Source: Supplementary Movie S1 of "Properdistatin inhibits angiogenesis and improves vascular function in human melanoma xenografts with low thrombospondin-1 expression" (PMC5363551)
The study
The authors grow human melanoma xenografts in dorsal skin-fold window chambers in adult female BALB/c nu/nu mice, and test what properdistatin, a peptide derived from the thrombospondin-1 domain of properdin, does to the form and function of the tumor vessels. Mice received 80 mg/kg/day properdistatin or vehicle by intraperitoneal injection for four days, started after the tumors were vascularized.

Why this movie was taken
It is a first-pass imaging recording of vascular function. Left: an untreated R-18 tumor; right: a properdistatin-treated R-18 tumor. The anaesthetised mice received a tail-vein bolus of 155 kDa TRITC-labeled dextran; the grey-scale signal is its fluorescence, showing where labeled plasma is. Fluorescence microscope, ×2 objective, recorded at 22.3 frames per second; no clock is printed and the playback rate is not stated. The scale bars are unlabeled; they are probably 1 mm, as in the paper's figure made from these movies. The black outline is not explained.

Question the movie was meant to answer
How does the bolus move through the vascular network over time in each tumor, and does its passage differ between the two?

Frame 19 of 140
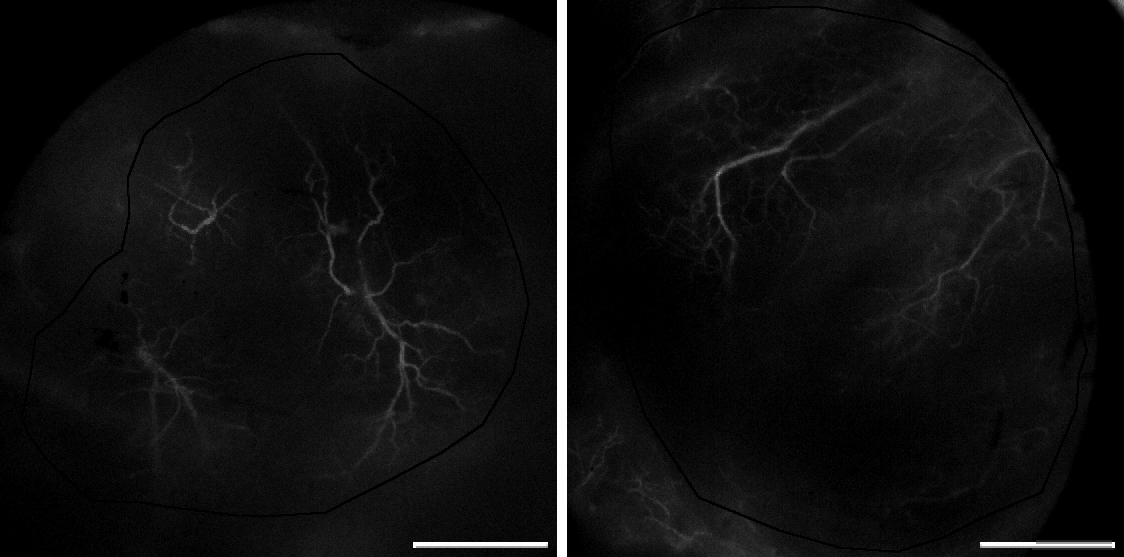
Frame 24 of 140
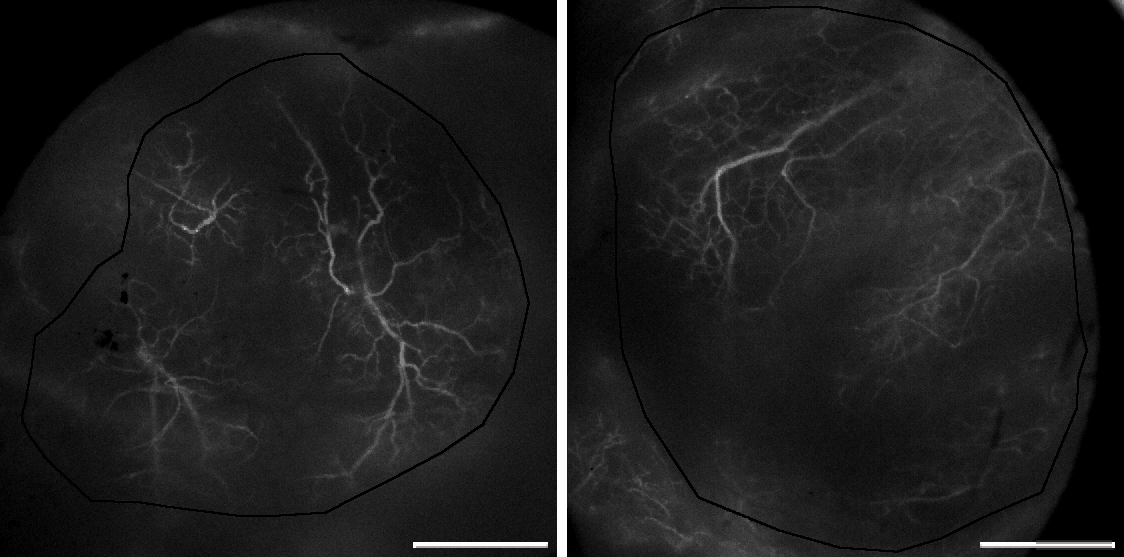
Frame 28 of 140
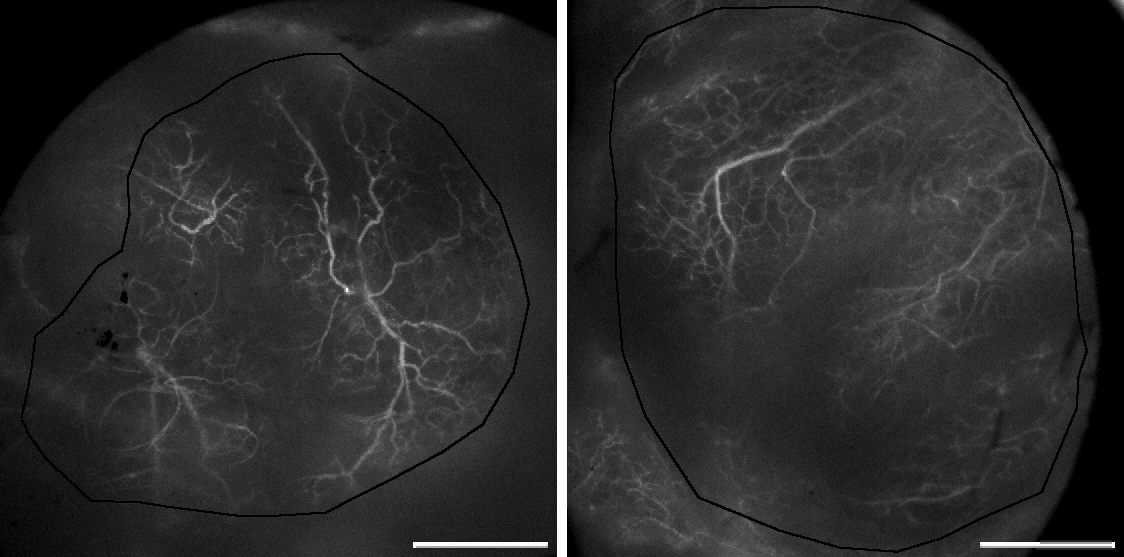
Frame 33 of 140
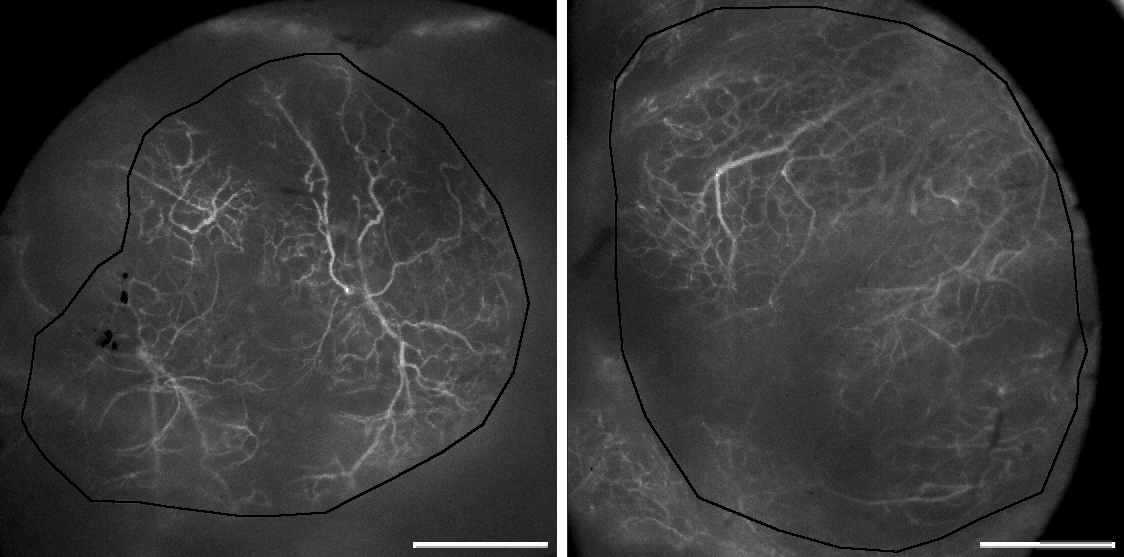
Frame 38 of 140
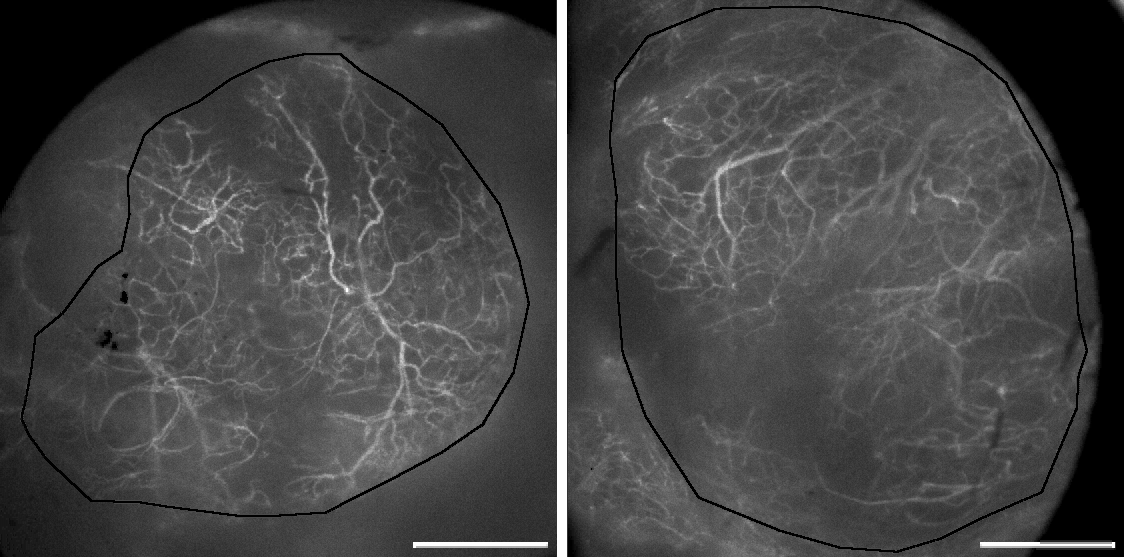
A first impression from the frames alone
A host bed beside the treated tumor fills with the first arteries, and may contribute to the border vein counted as tumor drainage. Seen: a fine vessel mesh just outside the outline is already faintly filled at frame 12 and clear at frame 16, when most of the adjacent lower tumor is dark. It has largely faded by about frame 60. The wide border veins between this bed and the tumor fill at about frames 45-60, before many fine vessels of the lower tumor reach them. Inference: supply reached this side of the chamber on time, so late filling inside the lower tumor is probably a local feeder or resistance effect. The border vein may first carry plasma that crossed host skin, so its half-filling time may not measure tumor transit. Flow direction is not resolved.

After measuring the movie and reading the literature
Early skin bed; edge vein's first source unclear
In one treated tumor, skin vessels just outside the margin fill as early as the tumor's own arteries, and the vein at the margin shows its first faint plasma slightly before the visible tumor branches beside it, but whether that first plasma comes from skin or from hidden tumor vessels cannot be told.

Two tests that would decide this finding cannot be run: tracking red cells for direction, and seeing the vessel connections hidden by the printed outline. The lag test that might replace them gave the wrong sign in its vein control. Source and direction are therefore inferences.

The observation holds in the one treated tumor. A mesh of host vessels outside the lower-left outline is lit faintly at frame 12 and clearly at 16, with the same raw half-rise as the upper tumor artery region (26 and 27). Supply reaches this side on time. The dark lower tumor is partly display clipping, with a raw lag of 2-5 frames, although its late venules lag much more (half-rise 67-78). The untreated panel shows no such discrete mesh at its lower margin.

Whether host plasma enters the border vein is less clear, and my checks disagree. On normalised curves the lower border vein and the tumor tributaries beside it fill together (half-rise 48-51 and 48-50). On absolute contrast, 4 of 4 lower-limb segments beyond the extreme left end show signal at frames 35-38, before any of 8 tumor-side segments, which begin at 39-48. That favours an early extra source, as the first reader suggested. But no mesh vessel could be traced into the vein, the limb's end nearest the skin begins later (40) than its middle, and host haze or vessel width could give the lead. A hidden tumor branch is at least as likely.

A second possible host input is a limb hugging the outline, whose front descends from an early vessel outside the line near (48,361). It reaches the lower limb later, but the delay is 12-22 frames with one family of backgrounds and only about 2-8 with local-percentile, raw or peak measures.

The consequence for the paper is small as far as I can test it. Blood supply time there is the peak delay in every pixel of the tumor mask, not half-filling of this vein, and Fig. 2A shows these edge veins as late. In my approximate reconstruction, removing them changes the treated median from 0.54 to 0.49 s, against 0.94 s untreated. Keeping them thus lengthens the treated value in this tumor. The venules chosen for velocity in Fig. 3 are not identified, so an effect there is untested.

The setting is known: the same group reports that supplying arteries and draining veins lie in surrounding normal tissue, and that R-18 venules drain at the periphery. What is left is staged filling of one edge vein in one recording, with its source unproved.

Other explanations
1. Host plasma fills the lower limb first, the first reader's version (about 30%). For: the bed is early enough, and the limb's first signal leads 8 of 8 measured tumor-side segments by 1-13 frames and starts near the outline. Against: 0 mesh vessels could be traced into the limb; 25% and 50% times tie; its extreme left end, beside the outline, is later (40) than mid-limb (35-37).
2. Hidden or deep tumor branches fill it first (about 35%). For: mid-limb is earliest, so the input may join there from below. Against: no such branch is seen.
3. The early lead is an artefact of vessel width and the host-haze gradient at the outline (about 30%). For: it vanishes on normalised curves, and raw half-rise there is dominated by haze. Against: limb and loop have similar final contrast (37-60 and 36-49), and the difference image shows the limb brighter.
4. The border vein is a late artery (under 3%): it half-fills about 30 frames after the artery, is wide and has converging branches.
(1-3 concern only the source of the first signal.)
5. Local feeder or resistance delay inside the lower-left tumor: consistent with on-time host and lower-right arterioles, but the feeder itself is untested.

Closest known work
Nearest: PMC3386940 (opened, passages). Same group, same R-18 window-chamber model: supplying arteries and draining veins lie in the surrounding normal tissue, with R-18 supplying arterioles central and draining venules peripheral. Same: host tissue carries the feeders and drains, and edge veins collect. Differs: the passages do not time host plasma entering an edge vein. Left as new: only the staged filling of one edge vein, source unproved.
PMC8426228 (opened, passages): same assay, tumor and surrounding tissue imaged together, arterioles then capillaries then venules by peak delay; no host correction in the passages.
PMC5469039 (opened, passages): R-18 with properdistatin, same BST readout; edge veins not discussed in the passages.
PMC3489843 (opened, passages): same peak-based BST definition; no host-drainage test in the passages.
PMC2858664 (opened, passages): feeding arteries and draining veins cross the tumor rim, and reversed venous flow after arterial occlusion in an ear tumor.
PMC4123308: abstract opening only.

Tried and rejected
My first version said host plasma was unlikely to be first; a check went against it, and I withdrew it.
Automatic paths ran along image borders. A first path for the upper border limb lay on or outside the printed outline; replaced in a check. The offset of 12-15 frames given earlier was narrowed after a check. Lag as a direction test failed in its vein control.
Two late vessels crossing at the lower-left corner, (146,496) and (133,500), half-fill at about 59-66, after the limb, so they did not start it. Outward drainage is suggested in 1 of 2 (50% slope 9 frames/100 px, CI 3-12.7; 25% slope zero); the other had no consistent slope, with intervals spanning zero.
An early vessel crossing at (175,503) to (185,525) rises at 15-26, peaks at 33-38 and fades as the vein fills: an arteriole by timing, not a venous input.

